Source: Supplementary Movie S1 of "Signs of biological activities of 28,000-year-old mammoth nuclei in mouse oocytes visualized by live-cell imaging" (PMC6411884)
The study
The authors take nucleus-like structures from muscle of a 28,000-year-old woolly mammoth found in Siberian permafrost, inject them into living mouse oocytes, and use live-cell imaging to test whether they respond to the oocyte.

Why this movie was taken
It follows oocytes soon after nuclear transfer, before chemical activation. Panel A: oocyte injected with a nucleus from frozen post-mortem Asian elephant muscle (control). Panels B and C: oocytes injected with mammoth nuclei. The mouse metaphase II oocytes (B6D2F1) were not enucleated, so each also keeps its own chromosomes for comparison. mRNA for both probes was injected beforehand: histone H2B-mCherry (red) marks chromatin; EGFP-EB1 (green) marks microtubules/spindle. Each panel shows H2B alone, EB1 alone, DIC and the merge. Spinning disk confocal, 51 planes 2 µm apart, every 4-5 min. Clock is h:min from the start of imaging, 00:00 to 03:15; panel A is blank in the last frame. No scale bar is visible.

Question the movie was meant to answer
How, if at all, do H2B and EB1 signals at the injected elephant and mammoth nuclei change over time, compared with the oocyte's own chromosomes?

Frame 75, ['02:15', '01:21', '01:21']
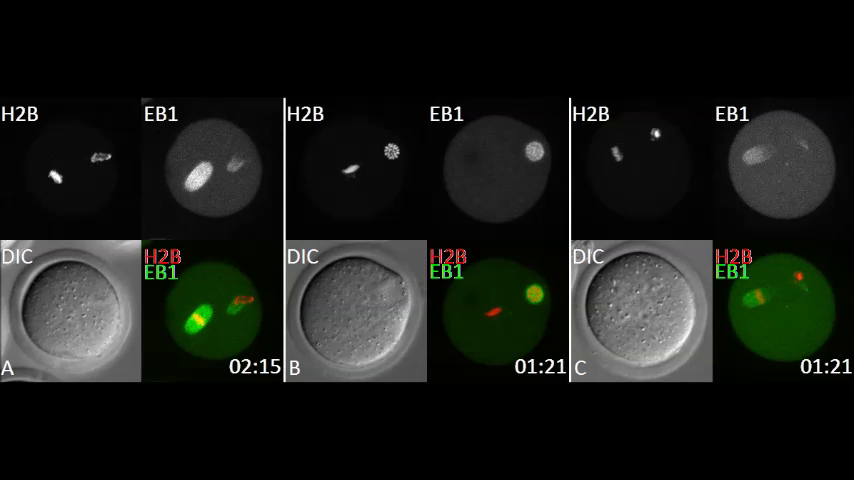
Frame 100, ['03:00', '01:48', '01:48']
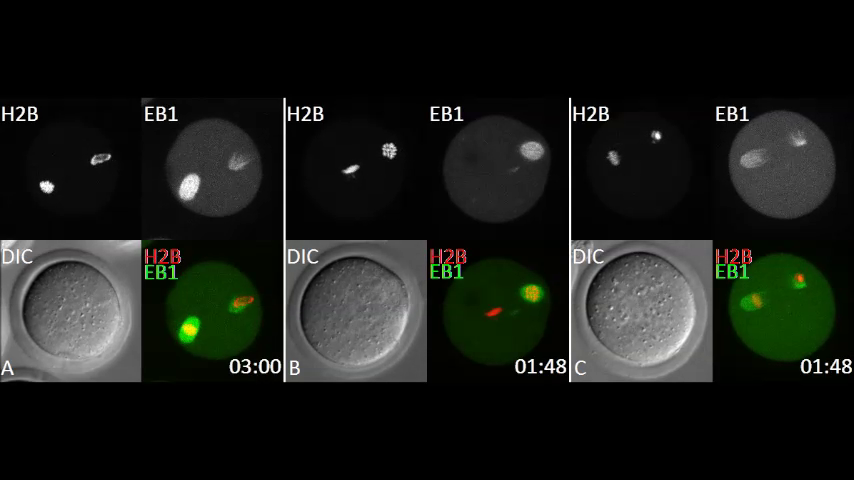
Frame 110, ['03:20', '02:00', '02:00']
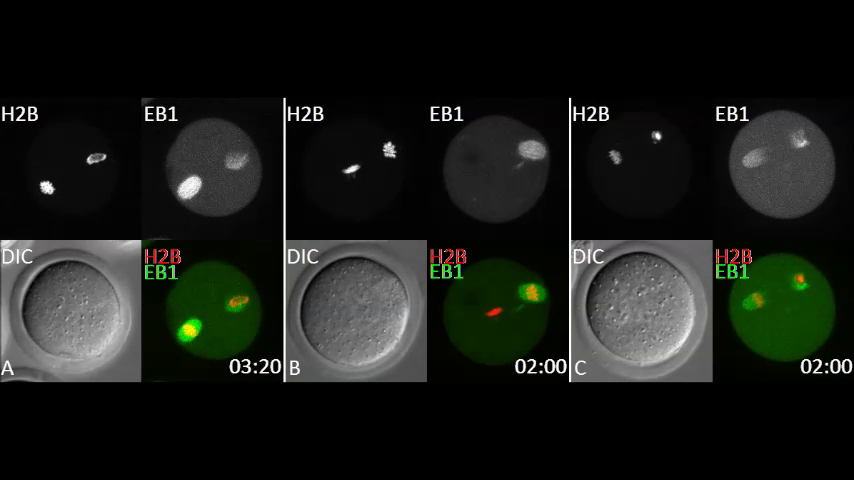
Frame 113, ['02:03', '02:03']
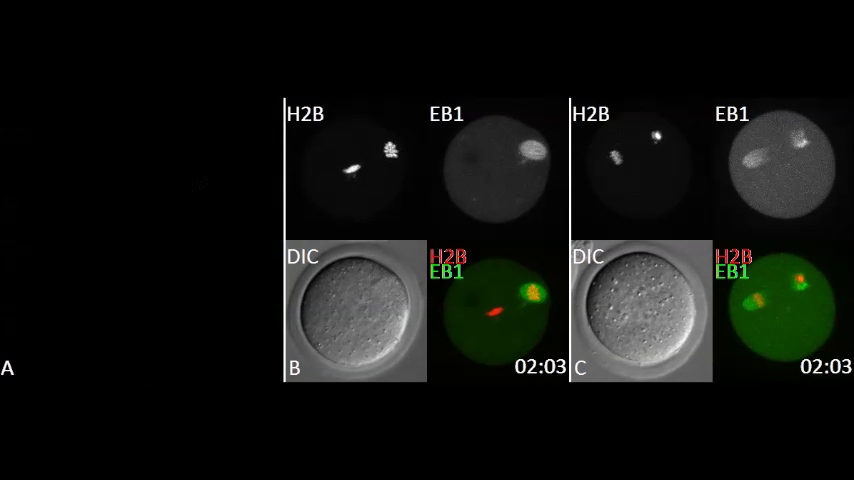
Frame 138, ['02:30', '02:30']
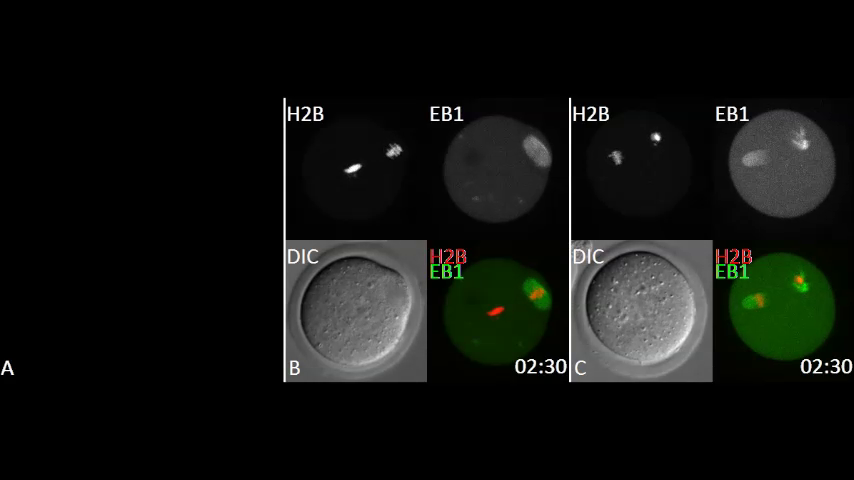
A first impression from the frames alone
One mammoth body acquires a persistent, spindle-like but disordered microtubule array that outshines the native spindle. Seen: an EB1 streak at about 01:18 thickens into a fan, splays, reaches past the compact H2B body from about 02:12 and lies on both sides by about 02:57, still unequal and without a plate. At its brightest it exceeds the native spindle from about 01:30. Known: chromatin can drive spindle assembly in oocytes, and DNA beads without kinetochores can become bipolar. Inference: ancient material can still engage spindle assembly, but recruitment is separable from bipolar sorting; the growing far-side bundle could be slow progress toward two poles. Depth and mixed viewing angles limit the brightness comparison.

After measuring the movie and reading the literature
Mouse egg builds lopsided spindle beside mammoth nucleus
In one mouse egg a microtubule array forms late and mostly on one side of an injected mammoth nucleus, and it looks brighter than the egg's own spindle mainly because that spindle is unusually dim in this egg.

No sham or DNA-free injection, pole marker, Ran test or 3D stack exists here, so what causes the array is untested. What can be measured is its presence, shape and brightness in one mammoth oocyte, with one elephant and one further mammoth oocyte for comparison.

The array is real. Nothing rises above cytoplasm at the compact mammoth body until 01:12; a streak appears at 01:18 and grows to about 400 pixels, while a sham region stays empty. It starts about 3 pixels from the H2B edge and touches it by 01:24. Far-side signal begins around 01:36-01:48. By the vertical axis it rises to 44% of the near side; along the array's own axis it levels at 20-26% from about 02:00. So 'slowly becoming bipolar' is open, not shown. The chromatin remains compact without a plate.

The brightness claim is true for this oocyte and misleading as biology. The array's bright pixels exceed the native spindle from 01:30 and end 2.5-fold higher, but the same ratio is 0.46 for the elephant and 0.63 for MOESM4: 1 of 3. Against its own cytoplasm, panel C's native spindle is only 0.97 at the start and 0.72 at the end, whereas panel A's is 4.27 and 3.5. The injected-body arrays are more alike: 1.82, 1.61 and 1.25. A dim or deep native spindle explains most of the effect; panel C's array is still the strongest of the three.

One-sidedness is common to 3 of 3 lasting arrays measured, including the elephant, so it is not special to ancient material. MOESM4 is an imperfect match because its array leaves with a chromatin fragment. A gap before contact is seen in 2 of 3 and fails in MOESM4. Panel B shows small foci away from chromatin but no lasting array at its mammoth body.

The source paper reports spindle assembly for this oocyte, shows the lopsided array in Fig. 3d, and counts 5 of 24 mammoth against 26 of 28 elephant oocytes. It does not describe the shape, kinetics or ratio in the passages read. Its kinetochore explanation is not required: beads and sperm chromatin without detectable CENP-A make spindles in intact mouse eggs. Bead work already separates recruitment from bipolar order.

Verdict: the observation stands, the brightness emphasis comes from the comparator, and what is left as new is a small descriptive detail.

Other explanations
1) Cytoplasmic aster or MTOC gathering at a foreign body without need of chromatin (about 20%). For: gap before contact in C and A; chromatin-free foci in panel B, 20-40 px from H2B. Against: B's foci stay at or below 74 px (C array about 400 px), B's H2B body gains no lasting array, and MOESM4 starts in contact. Not excluded.
2) Slow but normal route to two poles (about 25%, may coexist). For: vertical-axis far/near still rising to 0.44. Against: own-axis ratio level at 0.20-0.26 since about 02:00, no plate.
3) Rising probe or display scaling (<3%). Cytoplasm rises 52 to about 79, but array p95 goes from about 5 to 143 and the sham stays empty.
4) Body is polar body or native chromatin (<5%). The other set has plate and spindle from frame 1; Fig. 3d marks the compact body as mammoth.
5) Overlap in projection only (5-10%). Contact persists about 2 h, but no depth data exist.
6) Microtubules taken from the native spindle (about 10%). Native total falls in C as the array grows, but it also falls late in B with no array.

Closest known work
Nearest: PMC6411884 (source, opened) reports spindle assembly at this body and shows the array; it gives no morphology, kinetics or ratio.
PMC2664963 (opened, passages): DNA beads and sperm chromatin in mouse MII eggs retaining the maternal spindle induce bipolar spindles without detectable CENP-A. Same two-spindle design; differs in donor and in reaching bipolarity.
PMC3246454 (opened, passages): RCC1 beads in Xenopus extract form bipolar, monopolar and bad bipolar arrays. Same separation of recruitment from bipolar order; different system.
PMC8789866 (opened, passages): living somatic nuclei in mouse MII oocytes without maternal spindle form spindles in 44-59%.
PMC6713701 (opened, passages): abnormal somatic spindles in non-enucleated goldfish clones, at later mitosis.
PMC4501430 (search abstract only): mouse oocytes regroup acentriolar MTOCs into poles.
Left as new: only a measured description in one mammoth oocyte of late, mainly one-sided growth.

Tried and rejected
Rejected as causes: saturation, repeated frames, rising background, sham signal. Rejected: brightness above native as a general feature (1 of 3). Not supported: competition with the native spindle (B also fades). Weakened by my own later test: off-chromatin onset as common (2 of 3; MOESM4 is 0 px) and steady wrapping (own-axis ratio levels off). MOESM4's far/near of 0.00 partly reflects an array that leaves with a detached fragment, so it is a weaker match to C. A check failed on panel C and was corrected; three panel B detections in a check are label text. Seven literature searches gave no closer match, and two further ones neither.

